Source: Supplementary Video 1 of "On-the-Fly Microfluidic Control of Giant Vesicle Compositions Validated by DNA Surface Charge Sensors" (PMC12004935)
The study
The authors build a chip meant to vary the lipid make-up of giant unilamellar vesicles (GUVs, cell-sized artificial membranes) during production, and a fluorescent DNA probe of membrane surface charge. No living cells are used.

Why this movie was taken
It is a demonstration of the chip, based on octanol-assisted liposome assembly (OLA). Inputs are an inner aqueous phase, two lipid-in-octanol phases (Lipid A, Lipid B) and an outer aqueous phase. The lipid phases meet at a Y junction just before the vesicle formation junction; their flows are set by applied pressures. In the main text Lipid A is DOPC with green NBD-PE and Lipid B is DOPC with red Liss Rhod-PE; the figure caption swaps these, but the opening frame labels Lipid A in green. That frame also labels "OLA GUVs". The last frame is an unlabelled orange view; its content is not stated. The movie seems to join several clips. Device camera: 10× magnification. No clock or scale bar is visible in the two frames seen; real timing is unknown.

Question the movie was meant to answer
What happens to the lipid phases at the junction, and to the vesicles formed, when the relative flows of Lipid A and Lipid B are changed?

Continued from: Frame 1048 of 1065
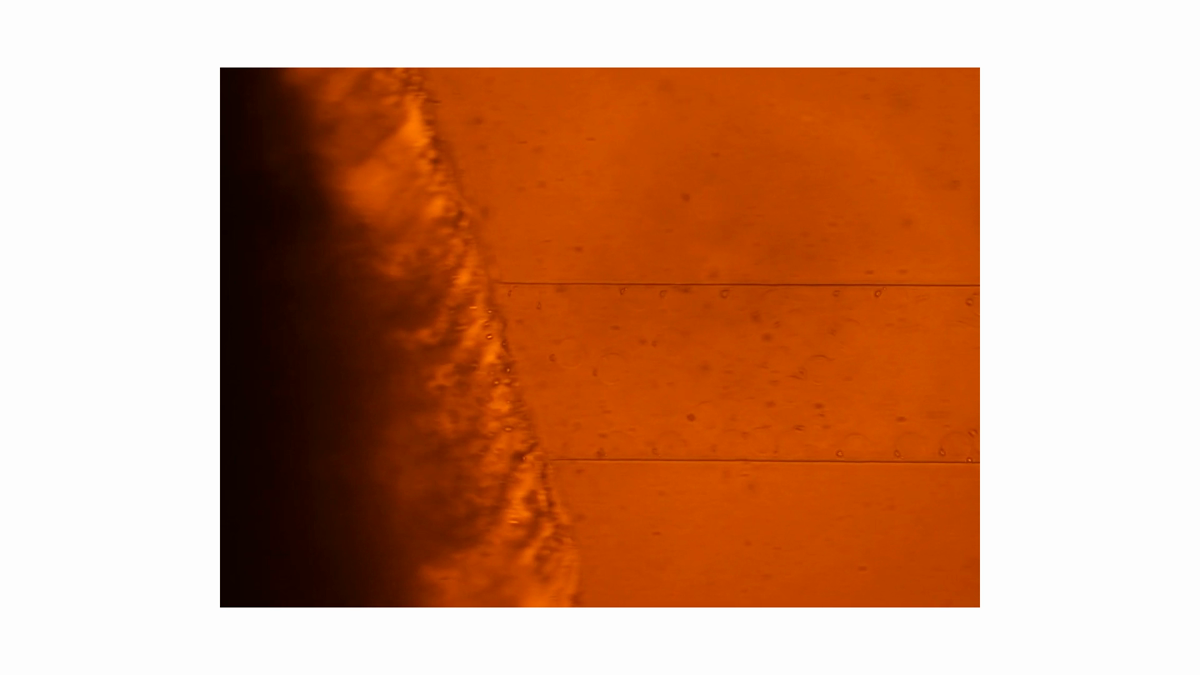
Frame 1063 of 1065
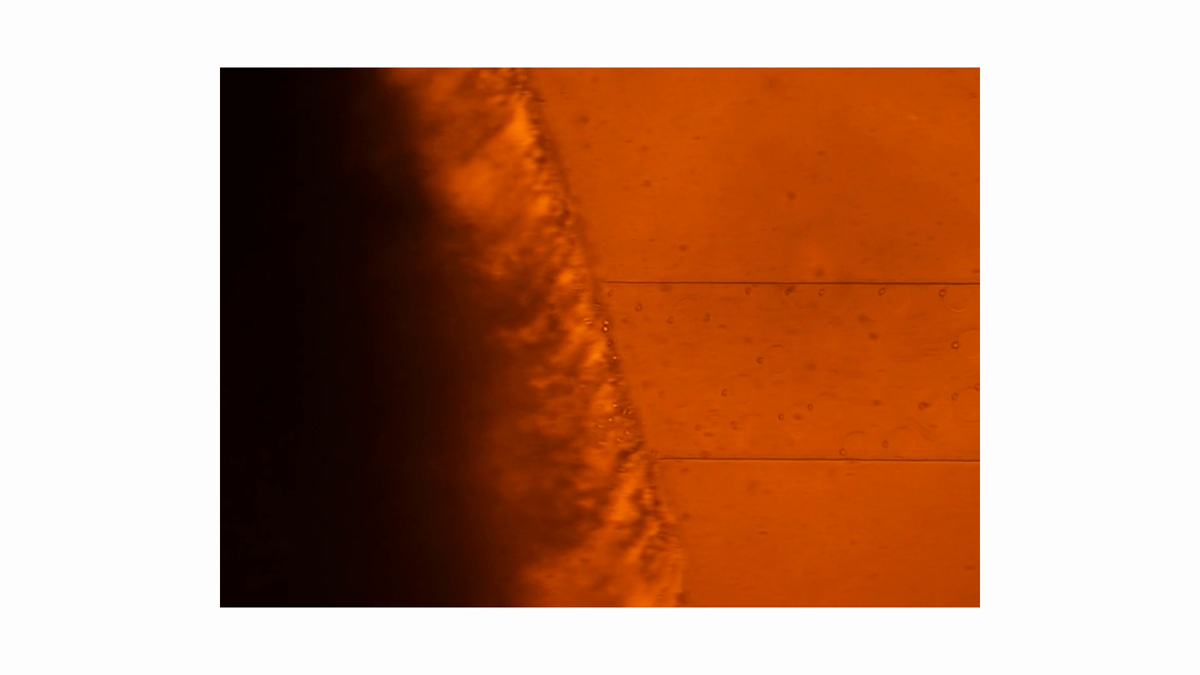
The vesicle stream is now emptying into the outlet well. Small refractive droplets, probably octanol pockets, gather against the rough well edge where the channel opens between its two walls, and their arrangement changes from moment to moment, so material is leaving the channel and some of it lingers at the edge rather than lodging there for good. Whether each droplet still carries a vesicle cannot be told, because a thin membrane would be lost against that rough background. A few faint rims with droplets beside them persist just upstream, so at least some vesicles arrive near the mouth intact and still carrying octanol. Fewer rims are visible close to the mouth, which could mean release or rupture but also poorer contrast. No pocket is seen detaching. In other OLA work, octanol's lower density helps separate released droplets from vesicles in the outlet (PMC7322398).

The movie thus ends having followed vesicles from formation to collection. Each lipid's dye was seen separately at a junction both lipids reach, but no flow shift or compositional response was shown.

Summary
The chip assembles giant vesicles by wrapping an inner aqueous stream in lipid-laden octanol, which the outer aqueous flow can pinch into droplets. From other OLA work, the octanol then dewets, zipping two lipid monolayers into a bilayer (PMC4735860). There is no clock, so times are frame numbers. The opening card says Lipids A and B are mixed at vesicle formation. In frames 211–351, Lipid A's dye enters through the inner branches, fills the shared arms (at the display's ceiling) and marks vesicle rims and leading caps. In frames 413–569, Lipid B's dye enters through the outer branches, hugs the outer wall past the Y and spreads inward toward the junction; it marks the caps and, more faintly, the rims. Vesicle number and speed match in the two clips. Brightfield (723–843) shows the Y junctions and a stable lens-shaped tip. The view then moves downstream: vesicles near the junction show smooth rims, those at 885–901 tapered or lobed pockets, and those by 940 mostly compact pockets. Vesicles with pockets reach the outlet by 1048–1063. No pocket is seen detaching.

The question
The movie does not answer the question about changing flows: the Lipid B band's position, a gauge of relative flow, stays fixed throughout its clip, and Lipid A's saturated arm signal shows no shift. It does support the principle. The lipids enter by different branches, run side by side, partly intermix in the arms, and both label the vesicle caps. Equal vesicle speeds and numbers suggest both clips share one setting, so both lipids probably feed the same vesicles. Dye brightness cannot give the mixing ratio. Pressure steps with both dyes recorded at once would be needed, reading the band's position and the vesicle rims together.

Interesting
1. Mixing is incomplete at the junction: Lipid B stays stronger on the arm side away from the inner aqueous stream. Lipid B could therefore start richer in the outer monolayer and Lipid A in the inner one. The lateral bias is clear; the leaflet asymmetry is a guess, since octanol may mix during pinch-off. Swapping the inlets and quenching only the outer leaflet's dye would test it.

2. Caps dim along the fan, by roughly a seventh with Lipid A's dye and a third with Lipid B's. Pockets could be losing octanol or lipid, but illumination and focus could also do this, and the two dyes need not share them. Low confidence. Rims do appear with both dyes when many vesicles are averaged, so a lack of Lipid B in the membrane is not supported. Flat-field-corrected tracking of single pockets would help.

3. Most pockets face downstream, near the junction (211) and far along the exit channel (940). Flow or pinch-off may polarise dewetting. The orientation is clear, its cause is not. Stopping the outer flow and watching whether pockets reorient would help.

4. Extra droplets travel along the walls beside vesicles that already have a leading pocket (999–1009). They may be released pockets, satellites from pinch-off, or second pockets. Their movement with the flow is clear, their origin is not. Tracking single vesicles with a labelled membrane from the junction to the outlet would separate these.

